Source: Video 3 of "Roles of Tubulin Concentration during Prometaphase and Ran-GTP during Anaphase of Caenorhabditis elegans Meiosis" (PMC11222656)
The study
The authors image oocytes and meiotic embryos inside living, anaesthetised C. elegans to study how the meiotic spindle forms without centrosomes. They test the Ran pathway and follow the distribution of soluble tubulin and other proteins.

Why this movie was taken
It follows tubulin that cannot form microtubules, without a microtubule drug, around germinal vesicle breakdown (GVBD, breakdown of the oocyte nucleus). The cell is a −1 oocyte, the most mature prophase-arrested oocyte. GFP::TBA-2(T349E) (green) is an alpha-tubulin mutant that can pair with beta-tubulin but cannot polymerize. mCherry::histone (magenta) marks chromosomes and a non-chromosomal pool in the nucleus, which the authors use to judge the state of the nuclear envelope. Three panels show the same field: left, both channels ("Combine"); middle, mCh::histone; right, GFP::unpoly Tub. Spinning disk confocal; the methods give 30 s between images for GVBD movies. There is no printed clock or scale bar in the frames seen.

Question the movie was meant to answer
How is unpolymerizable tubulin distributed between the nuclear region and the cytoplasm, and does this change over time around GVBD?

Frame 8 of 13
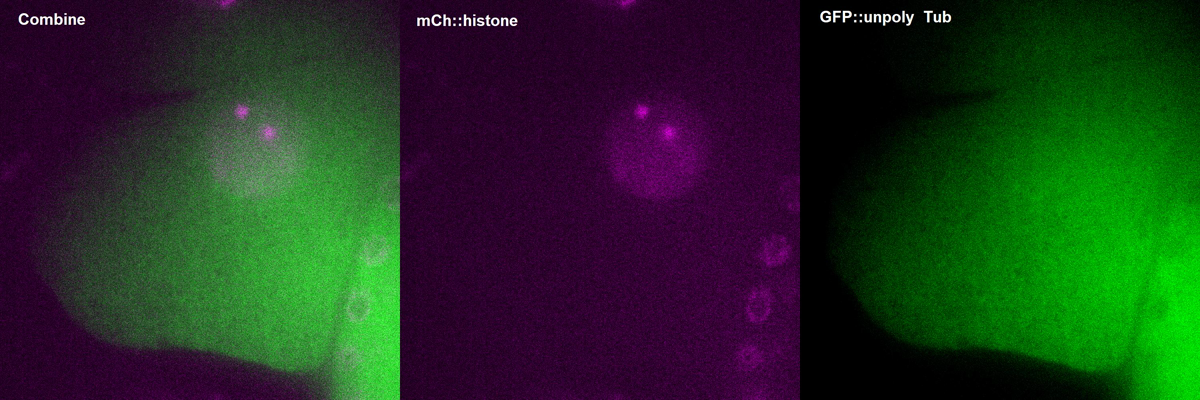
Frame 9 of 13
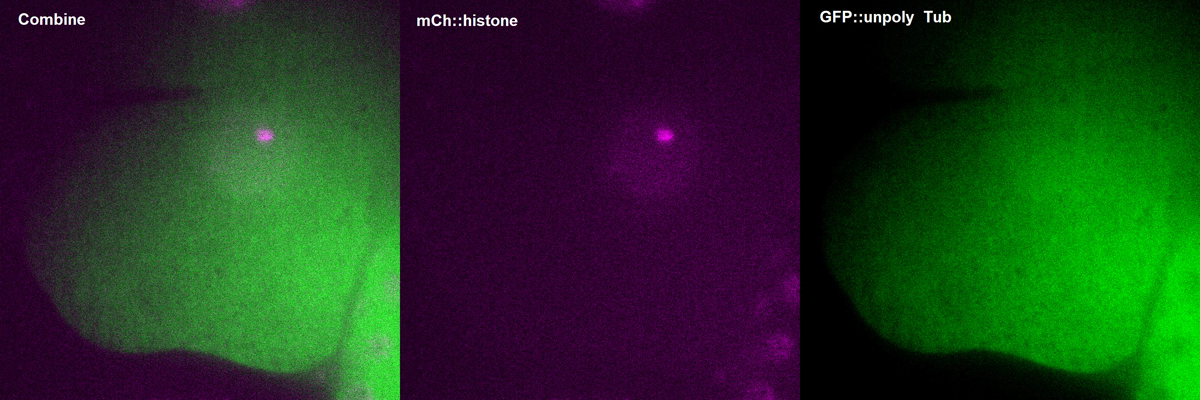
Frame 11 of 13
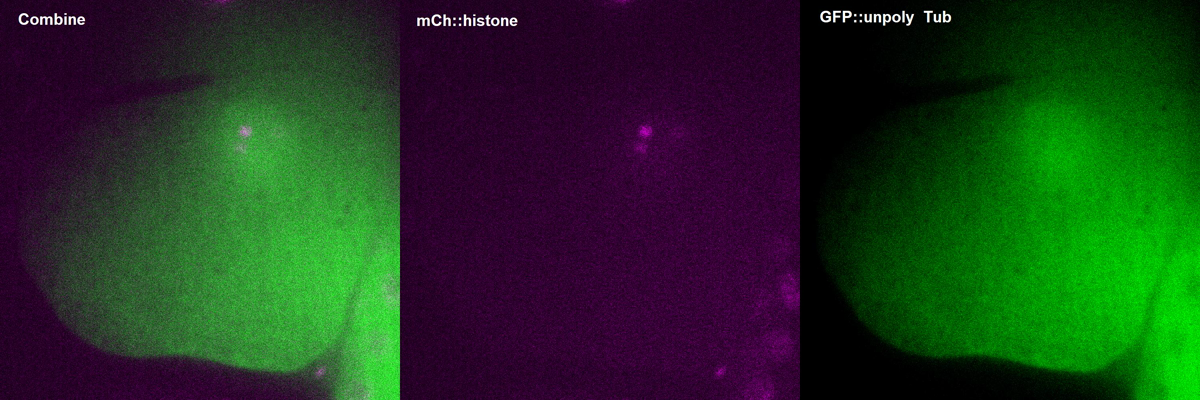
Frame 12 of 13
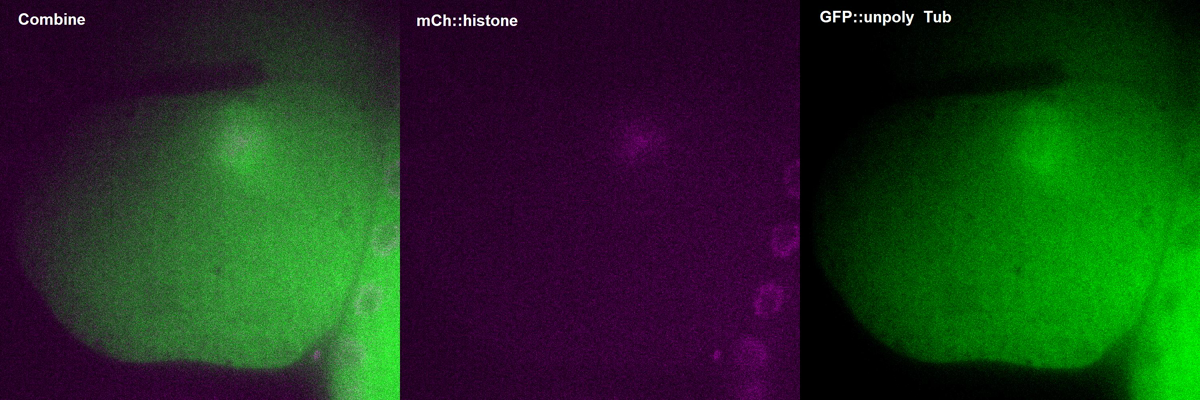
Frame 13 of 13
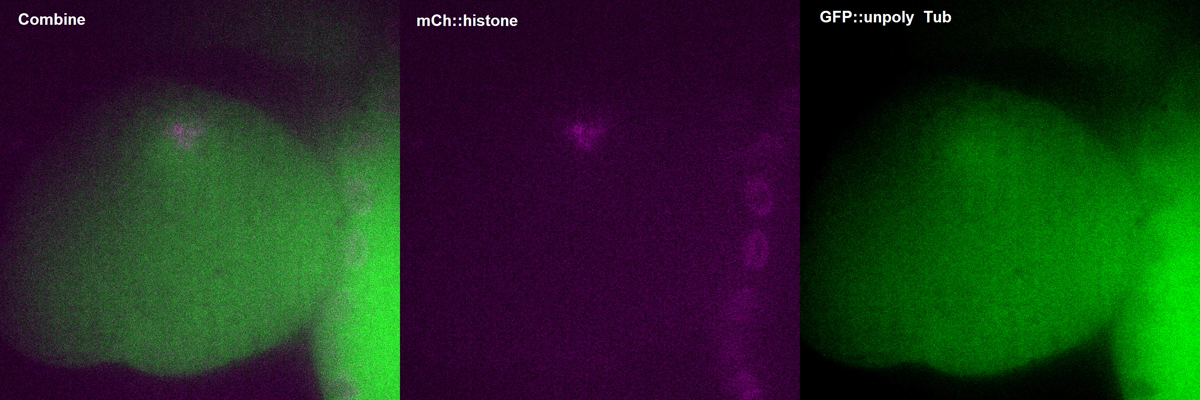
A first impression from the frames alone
Non-polymerizable tubulin rises above its cytoplasmic level in the nuclear region as the germinal vesicle breaks down. Seen: GFP::TBA-2(T349E) shows no nuclear disk in frames 1–7, a faint broad excess in frames 8–9, a clear soft-edged disk in frame 11 and the strongest patch in frame 12 (about 30–40% over adjacent cytoplasm by my earlier estimate). No fibres appear. Known: opening a barrier can only equalize a freely diffusing protein, and this mutant cannot polymerize. Inference: the region must favour soluble tubulin by binding, continued import, or exclusion of organelles that leaves more cytosolic volume. This would supply tubulin where an acentrosomal spindle is about to form.

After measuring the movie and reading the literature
Free tubulin concentrates where the egg nucleus opens
In one filmed worm egg cell, tubulin that cannot form filaments became about 1.3 to 1.4 times brighter where the nucleus was breaking open than in the surrounding cytoplasm, which is the result the source paper itself reports for this movie.

What could not be tested comes first. These movies cannot show why tubulin is enriched: there is no photobleaching, no cutting of the ER envelope and no z-stack, and the exact case (this mutant at nuclear breakdown) is filmed only once.

What is seen: in 1 of 1 oocyte, a tubulin that cannot polymerize becomes brighter where the nucleus was than in the cytoplasm around it. Against a surface fitted to the neighbouring cytoplasm, the ratio is 0.99-1.00 in frames 1-7, then 1.07, 1.13, 1.26 and 1.40 in frames 9-12; disks elsewhere never exceed 1.04. Frame 8 (1.02) is within noise, so the first reader's onset is one frame early. The nuclear histone pool falls over the same frames, so the rise accompanies the opening of the nucleus. The display black level is clipped, and an allowance for it lowers frame 12 to as little as 1.29. No filaments are visible.

Does it repeat? A GFP tetramer of similar size shows the same rise in 2 of 2 movies measured: to 1.21 in an oocyte and 1.13-1.38 in a mitotic embryo. A first tracking of the oocyte movie showed little rise before it lost the nucleus. The later-stage movie of the tubulin mutant looks enriched by eye, but two attempts to measure it failed their own controls, so I do not count it.

What is inferred: a tubulin-specific binding site is not needed, since the tetramer behaves alike. Continued import is unlikely because histone is leaking out. Organelle exclusion is the best main cause, at about 0.55: ER and organelle images fit and organelle area predicts 1.3-1.4-fold. Several results count against it as a full account. The paper's mean is nearer 1.2, small HALO and ribosomes only equalize, and tetramers with altered charge are delayed or never enriched, including the extra-negative one. That the enrichment helps a spindle form is untested; a reviewer says so.

None of this is new. This video's legend states it, Fig 4C plots it for ten oocytes, and Fig 4A draws the exclusion model. The inert protein and organelle markers that the first reader asked for are in Figs 4, 5, 7 and 8. The preprint says the same. In HeLa cells, cytoplasmic tubulin drops 15-20% at the same event. The finding is real, well seen and already the source figure's headline.

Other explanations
1. Charge- or size-dependent partitioning or weak general binding. For: charge variants differ, HALO equalizes. Against: the rule is not monotonic (extra-negative fails) and no partner is known. About 0.28. 2. Tubulin-specific binding in the nuclear region (Hayashi 2012, Metivier 2021, as cited by the source). For: the source says they saw slow recovery after bleaching and dependence on cofactor E. Against: the GFP tetramer is enriched too; this shows specific binding is not needed, not that it is absent. About 0.12. 3. Continued import. Against: histone leaks as the excess grows; the paper finds no pore or lamin return at metaphase II. No import test was run on this movie. About 0.03. 4. Focus, illumination or display artefact. Against: surface fit, nulls within 4%, opposite histone trend. Display offset changes only the size. About 0.02.

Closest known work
PMC11222656 (source, opened): same movie, same claim, quantified; nothing is left as new. PMC11042349 (its preprint, opened in passages): same probes, same three conclusions, same model. PMC12495482 (opened in passages): same lab; forcing ER into the meiotic spindle widens it; the passages read do not measure free tubulin concentration. PMC5778756 (opened in passages): HeLa cells; cytoplasmic tubulin falls 15-20% when the nuclear envelope permeabilizes, the dilution side of the same event; the passages read report no excess in the nuclear region. Not opened or found in searches, known only as cited by the source: Hayashi 2012 (worm mitosis, about 2-fold), Yao 2012 (fly embryo, about 1.6-fold), Schweizer 2015 (S2 cells, about 1.5-fold), Metivier 2021 (neuroblasts).

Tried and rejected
Illumination gradient and saturation: rejected as causes; black level limits the exact ratio. Frame 8 as onset: rejected, not separable from nulls. First V5 tracking lost the nucleus after about frame 24 and gave only 1.00-1.02 at frames 23-24; repeated with an ER-void template, which gave 1.09-1.10 there. The two differ in centre, ring and surface order, so the V5 onset frame is uncertain; the later rise to 1.21 was seen only with the second, and no null disks were reported for V5 or V10. V4, first attempt: one-sided ring, did not fall to 1 at anaphase. V4, second attempt with depth-matched nulls: nulls ran 0.93-1.15, tracking jumped, the ratio scattered from 0.75 to 1.30; values at frames 11-17 (1.15-1.30) exceed and frames 25-33 (0.94-1.02) do not exceed their nulls, in the expected direction, but frame 19 (0.95) and frames 45-49 (1.01-1.08) do not fit, so V4 is not used. Summed excess rises to frame 11 and is flat at 12, but one plane cannot tell total amount.

